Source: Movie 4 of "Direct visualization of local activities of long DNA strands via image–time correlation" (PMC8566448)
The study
The authors film single, very long DNA molecules from bacteriophage T4 (166 kbp, contour length about 57 µm) in solution with a hydrophobic antagonistic salt (PPh4Cl), and use pixel-by-pixel intensity correlation over time to quantify how the molecules move and change shape.

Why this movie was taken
It is one of a set of recordings at low salt (1 mM PPh4Cl) used to compare different DNA arrangements. There are no cells: purified DNA in a propanol–water solution is stained with the dye YOYO-1 and viewed by fluorescence microscopy with a 100x oil objective at about 25 °C. The camera was black and white and colour was added later: green is high fluorescence (dyed DNA), blue is the non-fluorescent background. Single panel, a 350 × 350 pixel crop from the centre-right of a larger field. Recording was at about 30 frames per second; the file appears to repeat frames, and its real duration is not stated. No clock or scale bar is shown. The dye can bleach.

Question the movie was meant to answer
How do the shape, position and brightness of the DNA molecules in this region behave over time, if they change at all?

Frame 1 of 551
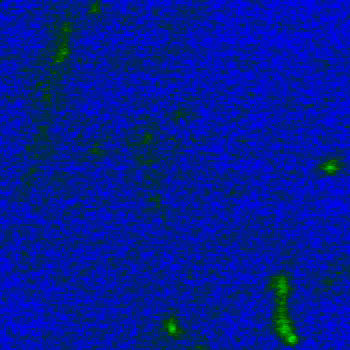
The system is purified T4 DNA in propanol–water, with no cells or enzymes, so any movement comes from thermal motion, solvent flow or attachment to the glass. Each intact molecule is a 57 µm polyanion that bends easily over its full length; free in solution, such a chain normally collapses entropically into a loose, constantly fluctuating coil. YOYO-1 fluoresces strongly only when bound to DNA, so brightness reports how much dyed DNA lies in focus at each point. PPh4⁺ is a bulky hydrophobic cation that can associate with DNA, screen its charge and alter its compaction; 1 mM is the low-salt condition. The experiment asks which segments move and which stay put.

Here the DNA adopts several arrangements. One molecule is drawn out into a gently curved strand, brightest at one end, where a folded segment or an attachment point may concentrate DNA. Because free coils rarely stay so extended, it is probably tethered or was stretched by flow, though one frame cannot tell. Two isolated compact spots could be coiled or condensed molecules, or fragments. In the close-up, a broken, much dimmer trail extends from a brighter patch, probably DNA lying partly out of focus; whether it is one molecule is unclear.

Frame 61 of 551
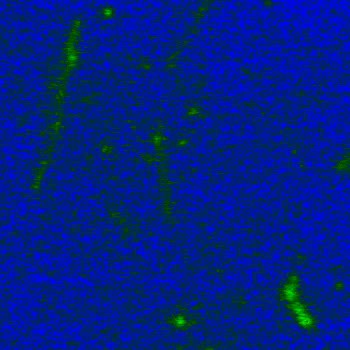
Two kinds of DNA behaviour now separate: molecules held in place and segments still fluctuating. The faint trail resolves into a nearly straight strand, and a dimmer strand and several small spots appear near mid-field, keeping almost the same relative positions. They are probably stuck to the glass, perhaps after flow stretched them; focus moving onto that plane explains their emergence better than DNA uncoiling, supporting the earlier out-of-focus reading. Their shared early sideways displacement is probably stage or field drift.

The bright strand is different. Its upper end stays near one site while the lower part swings, spreads into a blur, tightens again and finally kinks into a shorter shape. This fits a chain tethered at one end, its free segments driven by thermal motion. The bright compact molecules beside and below it jitter around their sites, suggesting confinement.

Meanwhile, a diffuse patch appears between the two straight strands, travels past a fixed spot and fades, probably an untethered coil drifting through and out of focus.

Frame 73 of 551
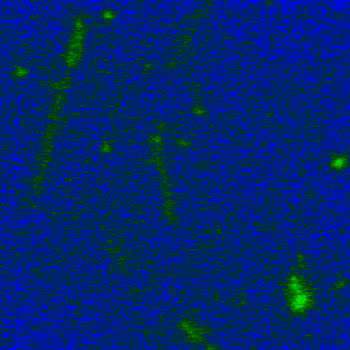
The DNA is trading extended for compact shapes, and neighbouring molecules do this in opposite directions. The bright strand first bends into a J, then its lower end draws back toward the upper part until it forms a short, thick body with a much brighter core. The same dyed DNA is probably packing into less area, as a tethered chain does when it recoils entropically; tilting along the optical axis could look similar. Meanwhile the compact molecule below it loosens into a dimmer, slanted streak, probably a coil unfolding or being stretched locally. These opposite changes argue against bleaching or a uniform focus shift.

The long straight strand keeps its general course, but its upper segment broadens and its middle shifts sideways. It is therefore probably pinned at a few points rather than stuck along its whole length, as I suggested earlier. A compact spot enters beside it, apparently free, and another brightens at the opposite edge. The diffuse coil remains faintly detectable, now farther along.

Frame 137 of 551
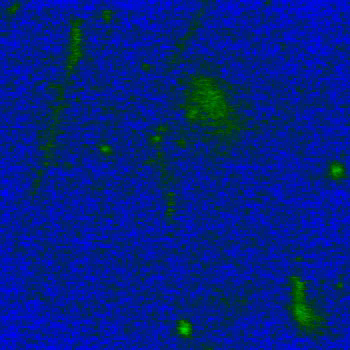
Freely moving DNA now passes molecules that stay anchored, which separates transport from internal fluctuation. A large, diffuse coil enters at the upper edge and moves down the field, its outline changing from a compact head with a tail to a broad cloud and then an oval. It passes over a fixed spot that does not move with it, so the spot is probably on the glass and the coil in solution. The small spot beside the long strand also moves downward, reaches the strand and is lost from view. This shared direction suggests slow solvent flow added to thermal motion.

The bright strand re-extends, blurs and ends as a curved strand, its upper end still near the same site. Its recoil was therefore reversible, favouring a tethered, fluctuating chain over lasting condensation. The molecule below it likewise returns from a streak to a compact spot. The straight strands keep their course; their late dimming coincides with a darker background, so DNA loss need not be involved.

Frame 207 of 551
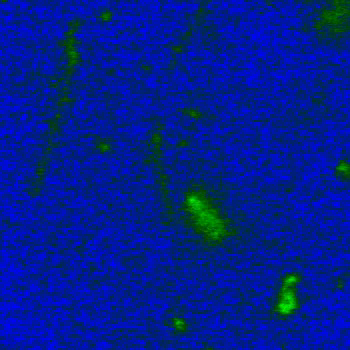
The free coil keeps travelling down the field while its shape fluctuates, but it slows to roughly half its earlier pace and its upper end finally comes to rest just beside the lower end of the dim straight strand. It goes from a diffuse oval to a two-lobed body, a bright head with a loose tail, a stretched form, a compact mass and finally a slanted rod. These reversals suggest thermal rearrangement of a flexible chain rather than progressive condensation. Its overall brightening probably means it has moved closer to the focal plane, and so to the glass. The rod's bright upper tip holds one site over the last few frames while the rest of the body hangs below it, so the coil may be starting to stick. The small fixed spot it passed over earlier reappears behind it unmoved, as expected of DNA on the glass.

The tethered strand keeps its upper end near the same site while its lower part swings across to the other side and shortens into a bright two-lobed body. It recoils while the free coil still drifts, so any flow is probably too weak to hold it extended. A second diffuse patch, probably another free coil, appears at the upper edge. The straight strands largely hold their course.

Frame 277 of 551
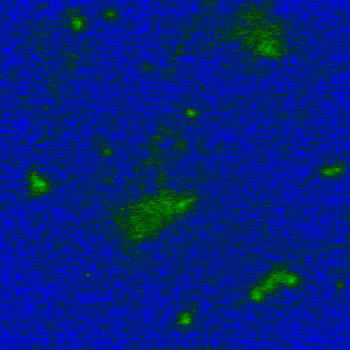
The long straight strand breaks, and its two halves recoil. Its bright upper segment first buckles; then a gap opens between one frame and the next, at the join between that segment and the thin part below. The gap widens from the break toward both ends over about nine frames, as the upper half draws up and the lower half draws down, each becoming a compact, brighter body at its own former end. Both ends were therefore probably anchored with the DNA under tension between them; once cut, each half can collapse entropically toward its anchor. Bleaching would not brighten the ends or sweep toward them. YOYO-1 is known to act as a photosensitiser that causes double-strand breaks in single T4 DNA molecules under illumination [PMC5561226], so photodamage is a likely cause, though nothing here reports it directly.

The travelling coil is now clearly caught: its bright upper tip stays at one site while its loose body swings from one side to the other and spreads into a fan. The original tethered strand swings the same way and re-extends into a bent chain, while the second coil moves in that direction too, slowly at first and then faster. The slow flow has probably turned sideways.

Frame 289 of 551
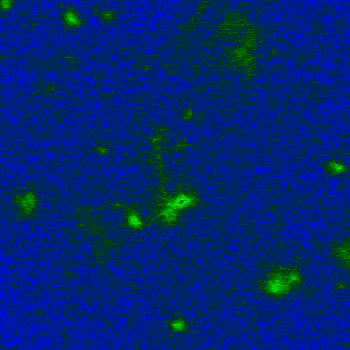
The caught coil separates into distinct bodies, suggesting that illumination may have cut a second molecule. Its fan first draws in to a brighter, slanted rod; then a compact piece abruptly appears apart from the bright body still held at the anchor, while a fainter cloud spreads beyond it in the sideways drift direction. The compact piece moves off but then stalls and shifts slightly back, and a faint thread may still join it to the anchored body. It could therefore be a dense bead on one partly stretched chain, and two overlapping molecules coming apart would also fit.

The halves of the broken long strand move farther apart, the lower one more than the upper, which supports continuing recoil toward separate anchors. The lower half also tightens and then loosens, so it keeps fluctuating.

The original tethered strand bends and shortens into a thick, two-lobed body, another reversible contraction. The second coil keeps drifting sideways and becomes more diffuse, probably by leaving focus.

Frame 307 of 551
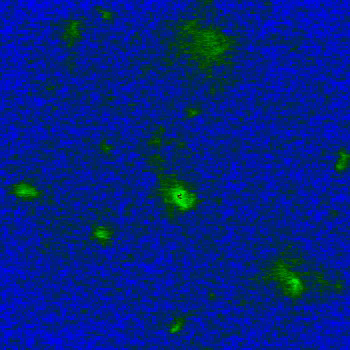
The compact piece released from the caught coil now drifts away on its own, which favours a free fragment over the bead on one partly stretched chain I suggested. It moves steadily away from the anchored body, spreading out midway and tightening again, and no thread is seen joining them. The anchored remainder shortens from a bar into a rounded, brighter body, consistent with a shortened chain recoiling toward its anchor, although tilting along the optical axis could contribute.

The original tethered strand contracts to a very bright core, then reopens into a loose body with one dense end. Meanwhile a diffuse body enters from the nearby edge, tightens into a rod and comes up against it; afterward they cannot be told apart reliably, so overlap, contact and joining all remain possible.

The second coil keeps drifting sideways, briefly concentrating before spreading again, so its earlier fading was not a lasting departure from focus. The halves of the broken long strand keep changing shape near their anchors; the upper one loosens and dims.

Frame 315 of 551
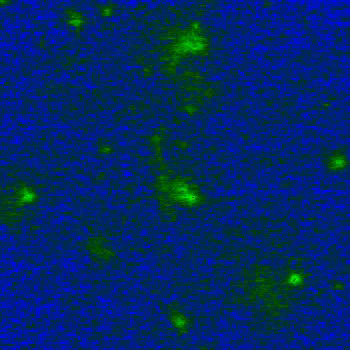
The original tethered strand loses most of its DNA after meeting the incoming body. The merged body first tightens around its dense end; that end stays as a compact, bright spot at the chain's old anchor, while a loose cloud spreads and moves off in the sideways drift direction. The spot keeps only about a third of the signal the tethered chain had before contact, and the cloud carries roughly twice what the incoming body brought. The cloud is therefore probably the incoming coil together with most of the tethered chain, cut or pulled free near its anchor. The loss is too abrupt for bleaching, although a loose part still attached but out of focus is possible.

The second coil keeps drifting, gathers into a bright head, then broadens again. A faint patch trails toward the fixed spot below it, either as a loose tail or as a separate molecule. The anchored remainder of the caught coil loosens and tapers toward the dim straight strand, so the two may be entangled or share an attachment.

The small body probably corresponding to the freed fragment shifts slowly, then swells and dims, as an unfolding coil or one leaving focus would. The upper half of the broken strand retightens, so its loosening was reversible.

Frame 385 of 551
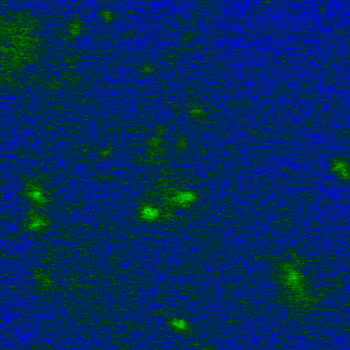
Loose DNA is carried sideways, and anchored chains keep losing or gaining pieces. The caught coil's remainder brightens, opens into a U, then loses its middle, leaving two compact bodies. One stays at the coil's anchor; the other wanders a short way downstream and comes back, so it may be held on the glass or joined by a thin, undetectable link. Photocleavage is again a likely cause.

The cloud that left the original tethered strand keeps drifting, passes over the compact molecule below and fades beyond it, while the anchored spot keeps its reduced brightness. The cloud was therefore free DNA and the loss was lasting. Another body then comes in from the nearby edge and merges visually with that spot.

The freed fragment can be followed as it unfolds, tightens and settles beside the lower half of the broken strand. It stops there, and the pair then carries nearly twice the signal that half had alone, so the fragment was probably captured. The second coil tightens into a bright mass, passes over the upper half, spreads widely and leaves across the field edge, so its compaction was transient. The upper half afterwards keeps only about a third of its signal, so part of it was probably carried off with the coil.

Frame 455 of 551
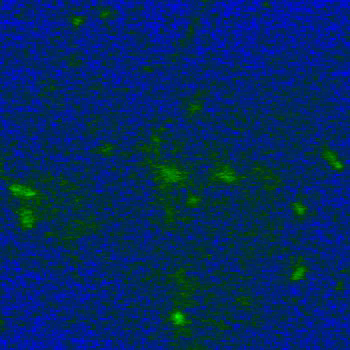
Flow and anchoring keep sorting the DNA, and held molecules keep losing pieces. One of the caught molecule's two bodies dims into a diffuse cloud, moves sideways and re-emerges as a dense oval, so it was not firmly held. This free piece reaches the held pair near the downstream edge and briefly forms one long, continuous body with its upper member. A bright body then lies apart at the field edge, and once it is gone the pair's signal is back near its earlier level. The piece therefore probably slipped past and left, unlike the fragment captured before.

The other body stretches into a bar with one end at its anchor, then parts, leaving a small spot there while the looser body moves to the dim straight strand. The newcomer from upstream stays separate throughout, so most of the chain has detached from a short anchored stub, by photocleavage or release.

The remnant of the original tethered strand tightens as a diffuse cloud separates and crosses the field. This time the remnant keeps its brightness, so that encounter was passing contact. Later a faint body comes away from it and its signal halves, probably a second loss. The dim straight strands and compact lower molecule stay in place, so the whole field is not drifting.

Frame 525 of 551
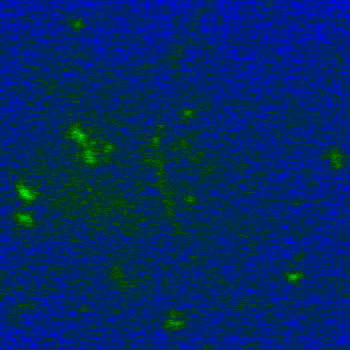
The two bodies near the dim straight strand no longer stay separate. A single body lingers against the strand, spreads into a broad haze, tightens into a bright spot and then moves away downstream. This suggests brief retention followed by release, although slow passage in front of the strand could look the same. Once clear, the DNA loosens into a dim streak and then gathers into a brighter, two-lobed body beside a fixed spot. It could be one fluctuating chain or two molecules travelling together. The straight strand remains afterward, so it is a separate, held molecule.

Attachment to the glass is not always permanent. The small spot beside the upper half of the broken strand, fixed until now, abruptly leaves its site, slides downstream until it overlaps that half and is lost as a separate body. The upper half stays.

Lower down, more diffuse patches drift the same way, probably free coils above or below focus. The two bodies near the downstream edge keep their sites while changing shape, and neither visibly departs, which supports anchoring. Held molecules on the upstream side also contract and reopen in place. Recovered brightness in several bodies shows that dimming alone does not mean bleaching.

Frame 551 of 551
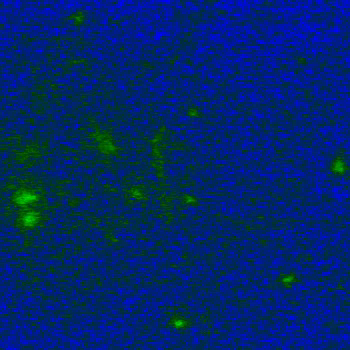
The two-lobed body beside the fixed spot comes apart, one part carried off by the flow and the other staying behind. The leading lobe drifts steadily downstream, spreading and dimming, while the trailing lobe moves back upstream to the fixed spot, then reopens there as a loose, slanted streak. That backward movement against the drift suggests a tethered chain recoiling to its anchor. Either a passing coil disengaged from it, or one chain was cut, perhaps by light; the frames cannot decide.

A broad haze, probably an out-of-focus coil, reaches the held pair near the downstream edge, overlaps its upper body and fades, leaving both bodies in place. The pair then moves apart and draws close again, as chains fluctuating about nearby anchors would. The dim straight strand and the upstream molecules also keep their sites.

To the end, then, anchored DNA changes shape in place while free DNA is transported. Several bodies remain bright, so bleaching does not dominate these changes.

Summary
T4 DNA is a long, flexible polyanion. Thermal motion reshapes it, slow flow carries free molecules, and probable attachments to the glass hold others. Times are frame numbers, because real duration is uncertain. From 1 to 73, one strand swung about a nearly fixed end and contracted; by 137 it had re-extended, so that contraction was reversible. Dimmer strands lay nearly straight, probably anchored under tension. From about 90 a free coil travelled down the field while changing shape, slowed, and was caught by its tip beside one straight strand at about 200. At 224 the longest strand parted, and within about nine frames its halves recoiled to compact bodies at their anchors. The flow turned sideways from about 205 and sped up. By 289 the caught coil had divided; its free fragment settled beside the lower half of the broken strand at about 330. From about 307 the original tethered strand lost most of its DNA, and later the caught coil and both the upper half and the tethered remnant lost more. Two bright bodies remained at the downstream edge at 551.

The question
The movie answers this partly. Shape, position and brightness all change, but differently for held and free DNA. Held molecules keep their sites while bending, contracting and reopening (1, 73, 137, 289), whereas free coils move across the field and fluctuate (90–200, 210–385). Brightness rises when DNA compacts and falls when it spreads, leaves focus or loses material. The authors describe two or three strands here turning into globules; the lasting cases seen are broken or shortened chains recoiling to an anchor, while free coils compact only transiently. Bleaching is real but uneven: several small fixed spots slowly lost about a fifth to a half of their signal, whereas the compact lower molecule kept all of its own. Depth, uncertain time base and overlapping molecules prevent reliable rates or identities, and this movie alone cannot show what PPh4Cl does.

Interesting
First, held chains shorten repeatedly: the long strand's break, two divisions of the caught coil, and the detachment of its last body from a small anchored stub at 450. YOYO-1 under illumination is known to cause double-strand breaks in single T4 DNA molecules [PMC5561226], and a companion recording of attached strands shows a similar parting with compact ends. I am confident the long strand broke, less so about the cause. Varying light dose and adding oxygen scavengers would test this.

Second, the original tethered strand ends with roughly a tenth of its early signal, mostly through two abrupt losses: about two thirds at 307–317, as a cloud left, and about half the rest at 440–450. Abrupt steps, beside a neighbour that did not fade, point to cutting or detachment rather than bleaching. Confidence is moderate to fairly high; a focus series would exclude defocus.

Third, the fragment that settled near the downstream edge stayed, and the pair's signal was nearly double that of the half alone, yet a later piece merged briefly and then left. Held DNA may capture passing fragments only sometimes, by entanglement or hydrophobic, salt-mediated sticking. Confidence is low to moderate, since glass adhesion could suffice. Two-colour DNA, passivated glass and a PPh4Cl series including none would separate these explanations.

